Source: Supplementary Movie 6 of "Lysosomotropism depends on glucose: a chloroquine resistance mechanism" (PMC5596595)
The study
The authors treat cultured 4T1 mouse metastatic breast cancer cells with chloroquine (CQ, 25 µM), a weak base that accumulates in lysosomes, and test how removing nutrients from the medium affects the response.

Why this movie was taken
It is one of eight movies following cell growth and morphology under four media (full nutrient; no serum; no serum and no glucose; no serum and no amino acids), each with or without CQ. The movie legend was not available and no treatment is printed on the frames. From the movie order, this one is probably serum-free medium with CQ, but the exact condition is unsure. Single-panel, label-free greyscale live imaging (Incucyte Zoom); there is no fluorescent marker, so brightness does not report any molecule. One frame per hour; the printed clock runs from 0:00 to 23:00, within the 24 h treatment. Scale bar 100 µm.

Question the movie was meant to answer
Do the shape, attachment and number of the cells change during the treatment, and if so, how and when?

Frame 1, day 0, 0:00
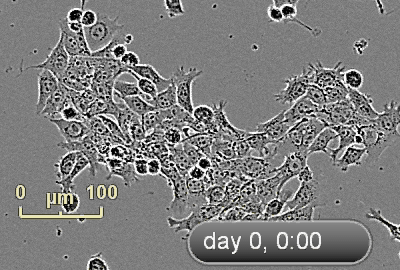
These 4T1 mammary carcinoma cells grow as an adherent, cohesive sheet: integrin adhesions and the actin cytoskeleton hold each cell flat on the plastic, while cell-cell contacts bind neighbours into islands. Their growth depends on serum factors and nutrients, and their lysosomes digest both endocytosed material and the cargo delivered by autophagy. Chloroquine diffuses in, becomes protonated and trapped in lysosomes, and is known from other work to swell them and block autophagic degradation. If serum is indeed absent here, the cells lose growth and survival signals while their recycling route is impaired; the movie asks whether they can stay attached, keep their shape and multiply.

At 0:00 the culture is still largely well attached. Most cells are spread and polygonal within a branching island, with oval nuclei and dark nucleoli visible in many. Cells at the free margins extend spiky protrusions or retraction fibres onto bare substrate, and a few lie isolated. A minority are round and refractile, some in touching pairs that could be recently divided daughters, though loosely attached or dying cells would look similar. The dark cytoplasmic granules cannot be identified as lysosomes without a marker, so this frame serves as the baseline, with no drug effect yet assignable.

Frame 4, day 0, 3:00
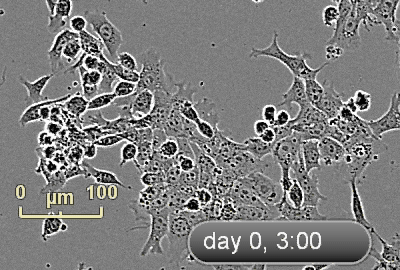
Part of the island loses its hold on the substrate while the rest stays flat, so the response is uneven rather than a uniform collapse. For the first two hours the sheet stays cohesive: margin cells extend and withdraw protrusions, and small gaps open and close, as in motile carcinoma cells. Between 2:00 and 3:00 the left arm contracts abruptly. Its spread cells become spindles or rounded, refractile bodies packed into a clump, and bare substrate opens between them. Actomyosin tension is probably exceeding weakened adhesions there, with strain passing between neighbours. Lost serum signals or chloroquine stress could contribute, but this field alone cannot assign either.

The centre and much of the right side keep broad, adherent cells. Two large round cells on the right at 2:00 suggest mitosis, but by 3:00 a lobed body sits near their position, more like blebbing. Four small round bodies appear about 70 µm away, where a spiky margin cell had been spread at 2:00, so they are more likely margin cells rounding up, or fragments, than daughters of that pair. Rounding therefore cannot yet be read as division or death.

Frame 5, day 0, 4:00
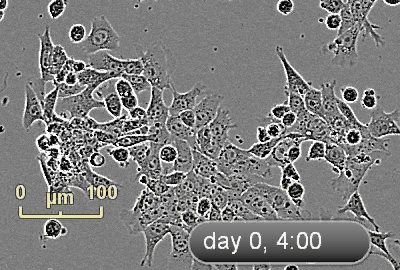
The upper part of the left arm regains its grip, so the contraction there was at least partly reversible. Cells that were spindles or rounded at 3:00 are replaced by broad, flat cells with visible nuclei. They form thin bridges with smooth, concave edges around bare openings, the shape expected when actomyosin tension pulls between remaining anchorage points. Renewed actin-driven spreading on working adhesions probably explains the recovery. Compact oval cells remain within one opening, and the granular clump just below stays crowded and unresolved, now with a hollow-looking round body at its edge that could be a swollen bleb or dying cell.

Elsewhere, cells remodel individually. On the right, a many-armed margin cell withdraws side extensions into a tapered shape, while cells beside the lower gap become more compact and round. The lobed body seen at 3:00 is replaced by two plain round cells again, probably the same pair as at 2:00, so its blebbing was transient and neither cell has clearly divided or died. The centre stays attached. Rounding and spreading thus coexist, with no clear net loss of cells or drug-specific effect yet.

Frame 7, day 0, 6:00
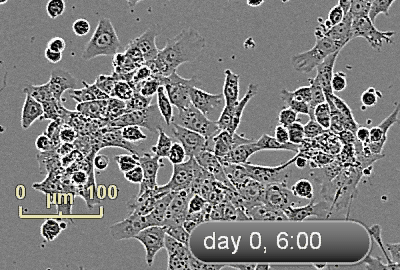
The culture keeps turning over its attachments, with contraction now moving to the right-hand cluster while other cells respread. There, flat cells at 4:00 draw into spindles at 5:00 and a crowded granular clump by 6:00, leaving thin strands below that are probably retraction fibres and a taut bridge around a smooth opening toward the centre. This resembles the earlier left-arm contraction, so it is probably recurrent actomyosin pulling. Meanwhile, cells from the upper-right island extend and join this cluster, showing that protrusion and adhesion still work.

On the left, spreading cells close the opening around the oval cells by 5:00, but by 6:00 a new gap appears and several granular, rounded cells sit in the upper arm. In the lower opening, a large round cell at 5:00 is replaced by two cells sharing a straight interface, the best candidate division so far. The hollow body beside them stays unchanged. A separate round pair appears on bare substrate, perhaps detached cells that drifted in. Net cell number remains unclear.

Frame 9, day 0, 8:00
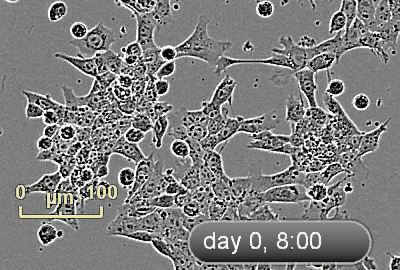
Several links in the sheet now part, probably because tension within the clusters exceeds what the thin connections can bear. At 7:00 flat cells still connect the left cluster to the centre. By 8:00 bare substrate separates them, and the left cluster is a dense, granular mass fringed with rounded cells and tapered spindles. The strands around the central-right opening also part between 7:00 and 8:00, leaving pointed cell ends facing each other across the gap, as expected if actomyosin pulls bridging cells off their anchors.

Adhesion has not failed globally: cells cover more of the field than at any earlier time, about 64% against 55% at 0:00. The right clump, strongly refractile at 7:00, looks flatter by 8:00. Above it, a cell from the upper-right island sends a long, thin process toward a newly spread triangular cell, and much of the lower sheet stays flat.

The round pair on bare substrate is gone by 7:00, consistent with loose cells drifting. The putative daughters are also gone: one lobed round body lies at their site at 7:00 and one plain round cell at 8:00, which argues against a completed division. Neither net growth nor a chloroquine-specific effect is established.

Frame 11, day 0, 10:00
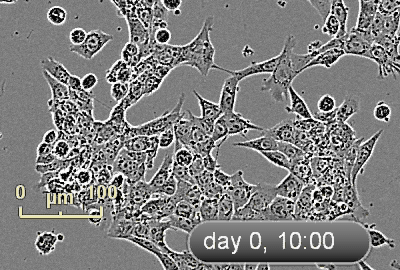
The islands rejoin, so the split at 8:00 was temporary: cells still spread, crawl and form contacts. By 9:00 cells flatten across the gap between the left cluster and the centre, and by 10:00 they form a continuous sheet. A rod-shaped central cell has joined the long process from the upper-right island, and another central cell reaches the right cluster, whose margins show flatter cells with visible nuclei.

Tension probably persists alongside this spreading. The upper-left arm crowds and partly rounds at 9:00, then by 10:00 is drawn into a narrow cord with smooth, concave edges, as expected if actomyosin pulls between anchored ends. Between 9:00 and 10:00 cells also become more coarsely granular in all the clusters, including the still-flat upper-right island. This could be cells thickening as they contract, or swollen vesicles; without a marker it cannot be called lysosomal.

Some cells are ambiguous. In the lower right cluster, a cell that had been round for hours gives way to two dark bodies of similar size at 9:00, and to two granular bodies side by side with smaller refractile ones at 10:00; late division and fragmentation both fit. The isolated lower-left round cell becomes knobbly, consistent with blebbing. Neither death nor a chloroquine effect is proven.

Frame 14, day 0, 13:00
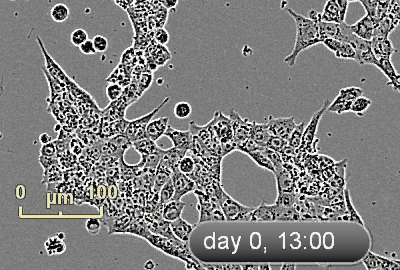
The sheet now compacts: links to outlying cells snap while the core knits together, probably under shared actomyosin tension. Cells cover about 64% of the field at 10:00 but only 54% by 12:00. The process to the upper-right island thins into a taut thread by 11:00 and is gone by 12:00. The island's tip cell withdraws, the upper arm straightens into a granular column, and the bridging cells are probably drawn into the sheet. That link was therefore temporary, but left, centre and right clusters stay fused. Their cells encircle the central opening, whose edge becomes smooth and rounded, as expected if linked cells pull along it.

The cells also coarsen. The left cluster and upper arm fill with dark and bright granules that hide most nuclei, and the rounded cells on the left cluster disappear into this mass, so whether they reflattened is unclear. Swollen vesicles, which chloroquine could produce, or thickening of contracted cells would both look like this. Central cells still show clear nuclei and stay flat.

A spread cell near the upper arm rounds up by 12:00 beside two other round cells; division or drift could explain the extra one. A small group separates from the right cluster, then partly respreads. By 12:00 a round body below the left cluster shows a hollow, bleb-like swelling. The lower-left isolated cell looks beaded at 13:00, suggesting blebbing or death, though not chloroquine as its cause.

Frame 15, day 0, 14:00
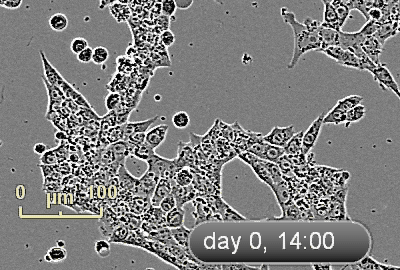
The sheet keeps trading contacts, probably under tension, losing some links and making others, with no overall collapse. Beside the left cluster, the thin bridge closing a small gap gives way, so the gap becomes an open, concave notch. A neighbouring pointed cell shortens its long process, while cells at the base of the upper arm fill the deep bay next to it. Higher up, the arm's left flank becomes more ragged and knobbly, suggesting local rounding or blebbing. On the right, a tapered sheet cell keeps its tip against the small outlying group, and the crowded clump looks slightly flatter, so adhesion still works. A thin strand along that cluster's edge has gone, probably by retraction.

Loose cells fare differently. The trio on bare substrate stays round, and the cell below the left cluster keeps its hollow, bleb-like swelling. The lower-left cell, beaded an hour ago, is again one compact body with small satellites, so it may be dying but is not progressively breaking up. No division is clear.

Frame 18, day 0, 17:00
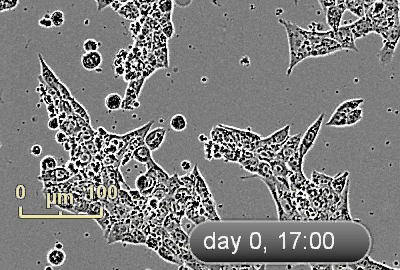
The consolidated sheet now breaks at its narrow links, probably because contraction outpulls adhesion there. The upper arm parts from the left cluster by 15:00, then narrows to a stalk ending beside a round cell. The arch over the central opening holds through 16:00 but has snapped by 17:00, leaving its stub on the right as a crowded, beaded mass, consistent with elastic recoil after anchors or junctions fail. A cell spreads thinly into that opening at 16:00, so protrusion still works, but only a thin spike remains at 17:00.

Rounding and blebbing also deepen: from 16:00 the left cluster and arm fill with dark, knobbly bodies, and by 17:00 the left cluster's smooth lower edge is ragged and the outer flank of its pointed arm is studded with beads. Small particles increase around the cells, probably shed blebs or fragments. This suggests growing stress and perhaps early death, although many cells remain attached, and the upper-right island stays flat. In other cells, apoptosis itself drives forceful actomyosin contraction through caspase-activated ROCK1 (PMC8087448), so the contraction could be an effect of dying rather than its cause. No division is clear, and chloroquine's contribution remains unassigned.

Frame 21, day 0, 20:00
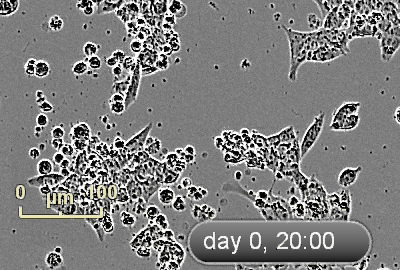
Compaction now gives way to widespread rounding and blebbing, and probably death: many cells lose the spread shape that held the sheet together, and this time most do not respread. By 18:00 the lower sheet has torn into a mass of rounded, blebbing bodies, and beads line the pointed arm of the left cluster and the upper arm. On bare substrate, the round group beside the upper arm breaks into a beaded mass in the same hour and then into separate knobbly bodies, the clearest case for death among single cells. The pointed arm collapses into a knob by 19:00, shedding round cells, and by 20:00 the lower mass has split into loose, beaded clumps. Failing adhesions probably let cortical actomyosin round and bleb the cells. Fragments and beads strengthen the case for apoptosis-like death, though only a viability marker could prove it.

The failure is uneven. The upper-right island's tip cell stays spread, and the upper arm's stalk becomes a slender, attached spindle. The right cluster opens a gap, leaving a pale trailing process, and releases one tapered cell. Two bodies replace the round cell beside the stalk; division or fragmentation could explain them. More round bodies therefore need not mean more cells, and chloroquine's role remains unassigned.

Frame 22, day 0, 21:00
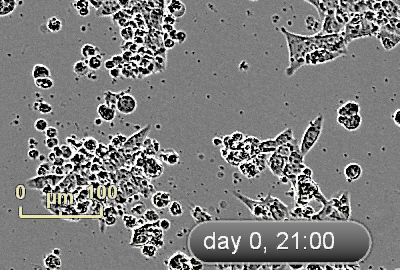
Detachment now reaches cells that still held on at 20:00, so adhesion failure is spreading from crowded clusters to individual cells. The slender spindle below the upper arm is gone; a large, smooth round cell lies near its site beside a knobbly one, and the arm ends in a blunt mass of beaded bodies. The spindle probably lost its anchors and rounded up, although mitotic rounding would look similar. To the right, the angular outlying pair becomes lobed and the tapered cell released earlier becomes round, as expected when cortical actomyosin tension is no longer opposed by adhesions.

The right cluster thins into strands around a new opening, and its pale trailing process shortens to a spike. The left cluster withdraws a pointed edge and gathers into a rounded knob. Yet one pointed cell there, the spindle beside the right cluster and much of the upper-right island stay attached. No division is clear; blebbing suggests death without proving it.

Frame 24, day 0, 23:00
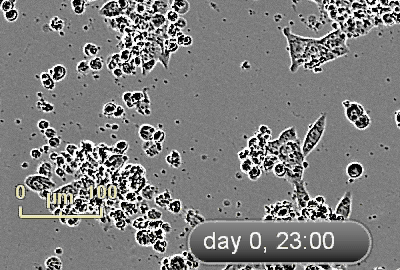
Rounding now reaches many of the cells that were still spread. By 22:00 the left cluster's pointed cell is gone, with an oval, bulging body near its site, while the spindle on that cluster's far edge shortens into an oval. The right cluster's trailing cell collapses into a beaded mass within the same hour. By 23:00 the strands around the opening have been replaced by another knobbly clump. Cortical tension, no longer balanced by anchorage, probably drives this rounding, and the beading fits apoptosis-like death. The beaded clumps stay where their clusters stood, so the cells have lost their spread shape without all floating free, and any flat cells beneath them would be hidden.

The upper-right island is failing too: crowded, refractile bodies replace flatter cells behind its still-anchored tip cell. A few cells hold on, including the spindle beside the right cluster, and pointed cells emerge at the upper arm's end, so some adhesion persists.

The large round cell below that arm gives way to two smaller bodies beside an irregular cell, leaving division or fragmentation possible. Overall, reversible contraction has ended in widespread rounding without demonstrable growth; chloroquine's share cannot be read from this field.

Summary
4T1 carcinoma cells stay flat while their substrate adhesions and cell-cell junctions balance actomyosin tension. Chloroquine, if present, would impair lysosomal degradation, while nutrient or serum withdrawal would remove growth and survival support; neither process is visible here. At 0:00 most cells form a spread, branching island with a few round cells. From about 3:00 to 10:00 clusters contract, bridges part and cells respread: the left arm contracts at 3:00 and partly recovers by 4:00, clusters separate at 8:00 and rejoin by 10:00. Cell cover rises meanwhile from about 55% to 64% of the field. From 10:00 the trend turns: cells become coarsely granular in every cluster, and the sheet compacts to about 54% cover by 12:00, fused around a smooth-edged opening. By 17:00 the arch over that opening has snapped, and knobbly, blebbing bodies and small particles have increased. From 18:00 to 23:00 rounding and beading spread through the clusters with little respreading. Death probably accompanied this. A few spread cells remain at 23:00.

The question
The movie answers this partly. Shape and attachment clearly change: contraction is reversible until about 10:00, granular compaction begins at 10:00–12:00, the sheet breaks at 15:00–17:00, and rounded, beaded clumps dominate by 23:00. Spread cells become fewer, but total number is unresolved, because cells overlap, drift and fragment. No division was confirmed. The clumps mostly stay in place to 23:00, so rounding is better shown than detachment. Supplementary Movie 5 shows this same field within a wider view, and the granular change occurs across it too. There, after a disturbance between 23:00 and 24:00 that looks like a medium exchange, much of the left clump is gone, so its rounded cells were weakly held, and the culture has not regrown by 47:00. In Supplementary Movie 1 cells instead grow from about 25% to 69% cover in 23 h with no such coarsening, and in Movie 7 the damage is milder and later and the cells respread after 24:00. The collapse is therefore specific to this culture's conditions. But the movies carry no treatment labels, and their pairing as wide and close views undercuts the guess of serum-free medium from movie order, so the loss cannot be assigned to chloroquine, nutrient removal or both.

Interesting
First, granularity rises at 10:00, about five hours before the links break for good, and in the still-flat upper-right island as well as in contracting clusters. It may report swollen lysosomes, or simply thicker, contracted cells. I am confident of the order, not the cause. Imaging LAMP1 and a caspase-3/7 reporter together, with ROCK inhibition to separate vesicle swelling from contraction, would test it.

Second, failure is uneven: crowded clusters bead, while the spindle beside the right cluster stays attached from 17:00 to 23:00. Crowding could concentrate tension or local nutrient depletion, or cells may differ in lysosomal stress. Confidence is moderate, as isolated cells also fail: the round group near the upper arm breaks up at 18:00. Varying plating density and tracking single cells with lysosomal reporters would separate these.

Third, the edge of the central opening is smooth and rounded at 13:00, and its arch breaks by 17:00, leaving a crowded stub. This suggests a shared actomyosin cable, but apoptosis itself also drives forceful contraction through caspase-activated ROCK1 (PMC8087448), so dying cells could have pulled the arch apart. This is tentative; laser cutting with labelled myosin II and E-cadherin, with and without a caspase inhibitor, would distinguish them.

